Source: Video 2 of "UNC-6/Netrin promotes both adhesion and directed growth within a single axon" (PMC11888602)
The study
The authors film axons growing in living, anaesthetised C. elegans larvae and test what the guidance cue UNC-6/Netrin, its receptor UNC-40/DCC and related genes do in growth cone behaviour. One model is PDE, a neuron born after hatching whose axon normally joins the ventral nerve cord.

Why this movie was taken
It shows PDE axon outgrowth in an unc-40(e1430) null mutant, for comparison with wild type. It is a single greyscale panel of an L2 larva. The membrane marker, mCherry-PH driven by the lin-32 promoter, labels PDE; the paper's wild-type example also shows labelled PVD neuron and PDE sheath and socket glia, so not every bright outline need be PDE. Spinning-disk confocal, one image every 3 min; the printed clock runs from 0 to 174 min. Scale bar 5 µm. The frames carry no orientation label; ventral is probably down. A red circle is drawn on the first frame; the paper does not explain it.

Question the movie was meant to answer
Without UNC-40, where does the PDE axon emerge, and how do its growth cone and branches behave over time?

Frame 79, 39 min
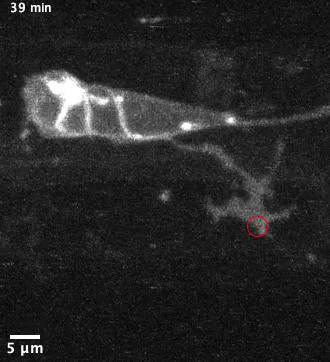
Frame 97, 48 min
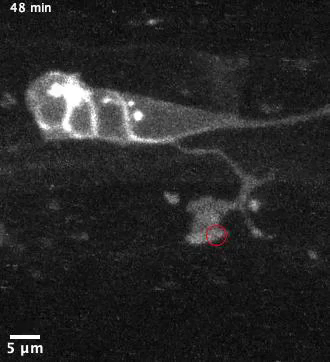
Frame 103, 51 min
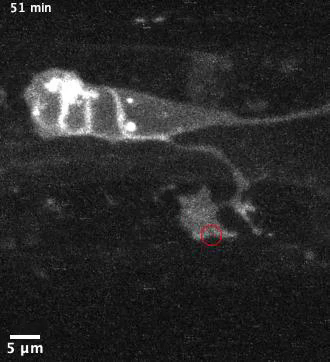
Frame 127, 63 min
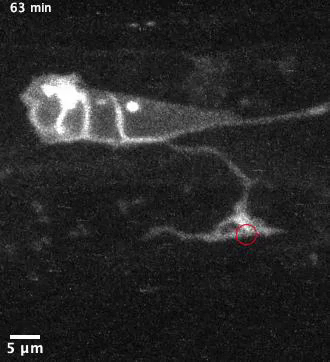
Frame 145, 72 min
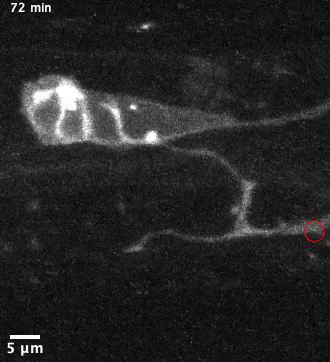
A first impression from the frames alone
Two branches of one growth cone meet, close a loop and merge into a single transverse bar instead of repelling. Seen: at 51 min the lobe and the rival arm are separate. By 54-57 min their ventral ends meet and enclose a gap. By 63 min the gap has shrunk to a small triangle inside the anvil, and by 72 min it is a compact T-junction. Both final arms therefore arise from a structure made by branch contact, not from a simple split. Known: UNC-6 and UNC-40 have been implicated in self-avoidance of PVD dendrite branches. Inference: without UNC-40, sister protrusions of this axon may fail to retract on contact, so they adhere or fuse and the T is stabilised. The alternatives are plain lamellar filling of the gap and overlap in depth.

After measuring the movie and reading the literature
Parts of one growth cone rejoin, closing a gap
In one worm lacking the netrin receptor UNC-40 (1 event in 1 animal), two parts of an axon's growing tip that had parted at their lower ends about 12 minutes earlier appear to touch again, enclose a small hole and collapse into the foot of a T; whether losing UNC-40 has anything to do with it is untested.

The test that the claim needs, contact outcomes with and without UNC-40, could not be run: there is one contact in one unc-40 animal and no scoreable sister-lobe contact in wild type.

A PDE axon in this worm makes a broad, flat growth cone that ends as a T. The first reader proposed that two rival branches met, failed to repel and merged.

The contact is there, with corrections. Each image is held for six frames, so about eight images cover it. At 42 min the future lobe and arm are one sheet; at 45 min their ventral ends part. The gap is near background at 48-51 min and still open at 54 min (3.9 SD). At 57 min a bridge of at least 10 SD, clear of the drawn circle, closes a hole of 5.5 um2, which is 1.5 um2 at 60 min. Closure holds at three of five thresholds and fails at the two highest, so the bridge is thin or dim. The circle touches the rim at 60-63 min. Small pits remain at 63-66 min at some thresholds; by 69-72 min there is a T.

Two parts of the claim weaken. The branches are halves of one sheet that parted 12 min before. And the final arms grow from outward-pointing ends already present, so contact reshaped the junction but did not make the arms. A second hole opened within the lobe at 54 min and filled by 57 min, which suggests that holes come and go in this cone.

The self-avoidance idea rests on PVD dendrites, where unc-40 mutants leave sister branches touching. The other movies do not settle it. In slt-1, with UNC-40 intact, a protrusion encloses a hole at 114-120 min, but the loop reads as open afterwards and may touch glia. With tethered UNC-6, a lobe meets its own shaft and rings a hole, by eye only. In unc-6, a sheet fills a wedge, by eye only. The exact event repeated in none of five movies. The wild-type panel is saturated.

The simplest account is inferred: both parts spread along one boundary, probably the ventral sublateral cord, rejoin there, and the sheet condenses. Depth overlap remains possible; fusion is untested.

The source paper describes lamellar cones, transient collaterals and restless filopodia, with no account of sister contact in the passages read. Its Fig 2A unc-6 panel shows a near-closed loop labelled only as a dorsal branch.

What is left is one real but ordinary event. Fast, full-depth imaging of sister-lobe contacts in wild type and unc-40 would test the rest.

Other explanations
1. Loss of UNC-40-dependent self-avoidance (first reader). For: PVD dendrites of unc-40, unc-6 and unc-5 mutants leave sister branches in contact (PMC6605669). Against: no opened movie shows PDE protrusions retracting on contact in wild type, so no lost response is shown; the two parts were one sheet 12-15 min earlier; loops or contacts also occur with UNC-40 present, though these are weak comparisons: different geometry, and the slt-1 one reopened. About 0.1.
2. Overlap in depth without contact. For: no z supplied, 3-min sampling. Against: the hole shrinks over successive images and ends as one junction. About 0.14.
3. Membrane auto-fusion. For: the T persists to 174 min. Against: no exchange assay; a sheet already continuous through the node would also give a T. About 0.03.
4. Artefact of circle, compression or display. For: the circle touches the rim at 60-63 min and closure is lost at levels 70-80. Against: the bridge at 57 min is outside the circle and at least 10 SD, closed at 3 of 5 thresholds. About 0.03.

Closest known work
Nearest opened paper: PMC6605669 (keyword passages). UNC-6, UNC-40 and UNC-5 mediate contact retraction of PVD tertiary dendrites; mutants leave branches touching. Same: touching sister processes, same gene. Differs: dendrite branches from neighbouring units, not parts of a PDE axon growth cone that had just parted; that work has wild-type retraction as control, this movie has none.
PMC11888602 (source, opened): same cone behaviour near the vSLNC, with no account of loop closure in the passages read.
PMC3788765 (listing only): dendritic filopodia contact each other in culture.
PMC8714070 (listing only): branches from lamellipodia or cone splitting are less stable than those from filopodia; no loops described in the listing.
Left as new: one timed example of a PDE cone re-closing a gap in unc-40. Infilling between protrusions is textbook knowledge; searches 27 and 39 did not return a paper that documents it directly.

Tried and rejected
The hole detector run over whole panels of Videos 1 and 3 was rejected: it flagged drawn circles and probably diffuse background, giving many false holes even in the wild-type panel. The fixed-threshold version found the main-movie hole and the slt-1 loop at 114-120 min (level 60; level 80 only at 114), but no slt-1 loop from 123 min on, nothing in Video 8 (tested frames 175-199, which stop before the ring seen at frame 205), and in unc-6 only one 26-px spot. So I withdraw my earlier statement that persistent loops occur with UNC-40: only transient closure is measured there. The wild-type panel cannot serve as a negative, being saturated at the junction. Searches on neuronal self-fusion and sister axon segregation gave no matching case.

